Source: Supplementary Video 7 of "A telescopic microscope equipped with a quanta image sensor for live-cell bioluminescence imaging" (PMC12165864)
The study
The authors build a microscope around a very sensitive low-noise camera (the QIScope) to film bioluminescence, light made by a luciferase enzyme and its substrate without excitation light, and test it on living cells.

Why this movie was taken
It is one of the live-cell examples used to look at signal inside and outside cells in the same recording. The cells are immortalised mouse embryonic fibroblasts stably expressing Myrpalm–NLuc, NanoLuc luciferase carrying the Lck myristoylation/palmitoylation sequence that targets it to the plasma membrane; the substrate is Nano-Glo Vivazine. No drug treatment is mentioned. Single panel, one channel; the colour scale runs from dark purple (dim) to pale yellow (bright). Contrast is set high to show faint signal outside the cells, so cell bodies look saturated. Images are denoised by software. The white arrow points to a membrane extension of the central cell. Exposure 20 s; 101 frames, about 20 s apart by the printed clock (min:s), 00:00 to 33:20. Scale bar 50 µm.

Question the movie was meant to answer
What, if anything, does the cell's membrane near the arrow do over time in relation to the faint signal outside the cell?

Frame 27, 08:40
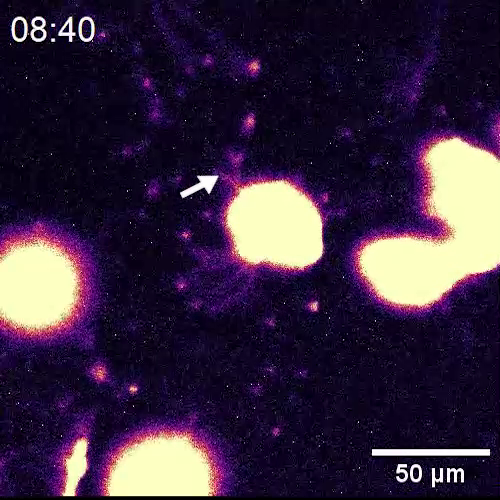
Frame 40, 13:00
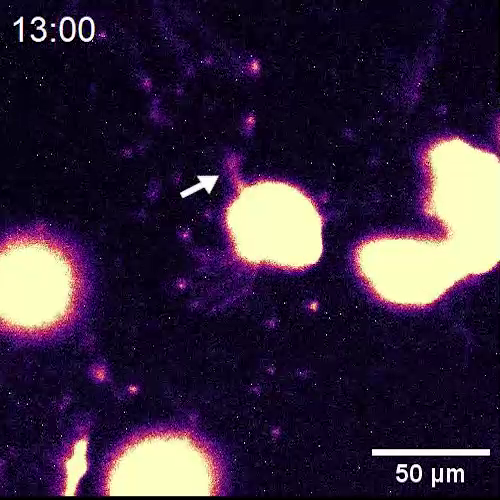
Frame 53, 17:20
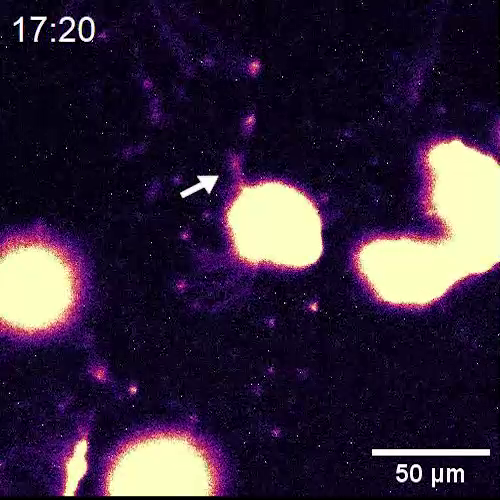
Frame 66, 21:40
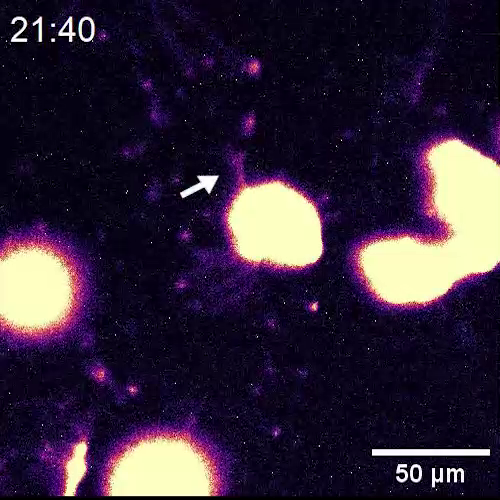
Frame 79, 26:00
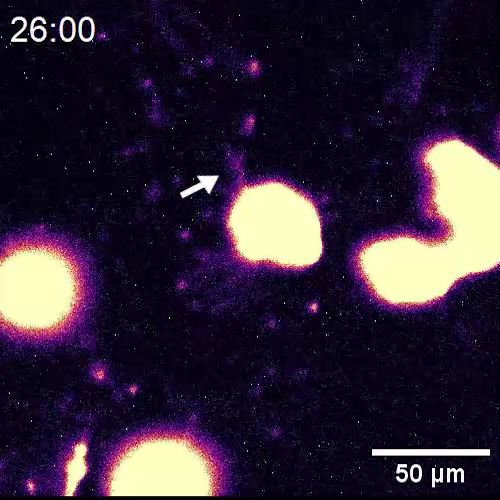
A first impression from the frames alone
A nearly lost membrane link refills and then drains again without detaching. Seen: the link between the cell edge and the outer patch is faintest near 08:40. It brightens about 1.5-fold between about 10:00 and 12:20, is strongest to about 16:00, and is weak again by about 23:00. The fixed puncta only dim over this time, so a rise in substrate does not explain the gain. Known: retraction fibres and tethers can exchange membrane with the cell body, and some can guide renewed protrusion. Inference: the cell may be reusing an anchored remnant as a track or membrane reservoir, with one fill-and-drain cycle of roughly ten minutes. A process settling into and out of focus is the main rival, and there is only one cycle.

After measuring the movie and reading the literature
One cell arm brightens, shifts, then fades
In one fibroblast, one thin arm that had become faint brightened again at about 10–13 minutes, became wider and shifted sideways, then narrowed over a glowing patch and faded; this fits a moving or re-extending arm better than one fixed tube filling and emptying, but the cause was not tested.

This rests on one process of one cell in one movie. The tests that would settle the cause (raw counts, z-stack, actin marker, FRAP) cannot be run here, and one prediction of my first reading failed: an outward-spreading front.

The central fibroblast is slowly rounding up; its bright outline shrinks by about 13%. Of ten processes and faint structures measured, only the arrowed one brightens clearly between about 9 and 12–13 minutes. Its halo-subtracted signal about doubles and then falls by half by 23 minutes. Control boxes elsewhere do not match its absolute gain, eight of nine fixed puncta dim (one rises, x1.23), and the gain does not depend on the assumed display gamma. The first reader saw something real.

The wording needs narrowing. The link was never nearly lost; its faintest ridge was about twice the glow beside it. It does not simply brighten in place: the feature widens from 9 to 14–15 pixels and its centre moves about 1 µm left, then returns and narrows over the patch. The fade is mostly real but partly general dimming, about 38% after puncta correction against 48% before. By another measure the link is still half again above its trough at the end, so 'drains again' is not secure.

I first read the rise as travelling outwards from the cell. That holds for ridge peak but not for width-integrated signal, where the delay is one frame with an interval of zero to two. I withdraw the wave and its speed; the later ridge peak reflects narrowing.

What remains is an inference: a process or second strand re-extends or swings in beside the faint link and converges with it. Filling of one anchored tube and a local tilt through focus both remain possible. Widening during the gain argues against simple focusing. Timing is good to a minute or two because of a video keyframe and multi-frame denoising.

The authors describe this event as an extension moving to find and attach to a surface-bound vesicle. They show no brightness curve in what I read, and neither Extended Data Figs 7 and 8 nor Supplementary Fig. 10 adds one. In Video 3, the only comparable recording, neither of two processes refills. Sweeping and regrowing filopodia, cyclic actin growth in pulled tubes, swellings that shrink back and respreading along retraction fibres are known. What is left is one rise and fade, of unproven cause.

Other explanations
1) The same anchored link fills and empties (reader's reading), about 0.2. For: near-simultaneous gain along the link, integrated area up and down. Against: lateral shift and widening; FRAP not available.
2) Process tilts in z through focus, about 0.2. For: one focal plane, thin process, near-simultaneous gain. Against: a feature coming into focus should narrow, but it widens from 9 to 14-15 px while gaining; on fading it stays at 10-11 px; widths of the 5 puncta measured change little. A local tilt is not excluded without a z-stack.
3) Travelling swelling in a fibre, about 0.05. For: a bright spot at rows 162-166 near 15:40. Against: no propagation in integrated signal.
4) Substrate, drift, codec or display alone, under 0.05. 8 of 9 puncta dim, drift is at most about 0.6 px during the rise, and the gain holds for three gamma values.

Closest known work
Nearest: PMC12165864 (source; passages opened): the same event as movement and attachment. Left as new: only the brightness rise and fade of this one process.
PMC8960877 (passages opened): filopodia sweep, bend, grow and shrink over minutes, and pulled tethers fill with actin; actin label and tweezers, not membrane luciferase.
PMC13578904 (passages opened): cyclic growth and retraction of actin in pulled axonal membrane tubes; closest to a fill-and-empty cycle, but actin in neurons.
PMC9950420 (passages opened): migrasomes on NRK retraction fibres form and some shrink back; discrete swellings.
PMC7614879 (passages opened): daughter cells respread along retraction fibres; post-mitotic.
PMC3369929 (abstract opening only, in search): pivoting filopodia of HIV-infected dendritic cells.

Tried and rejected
Outward wave at 2 µm/min: my own earlier claim, withdrawn because width-integrated signal shows no clear delay (one bootstrap in a check stopped with an error and was rerun). Substrate rise: 8 of 9 puncta dim, 1 rises x1.23. Drift and stage focus: rejected as sole cause. Pure sideways move across a box: the wide box still gains +3.63 against a largest control gain of +2.70, though its left part also stays flat (12.2 to 12.7). General respreading: cell area falls from 6679 to 5810 px. Edge-sector test: weak-signal sectors reached ratios above the link's 1.70 (up to 1.84 on the same cell, 2.44 beside the scale-bar region), so ratios in dim sectors do not single out the link. The saddle trace in a check hit the arrow graphic and is not used.

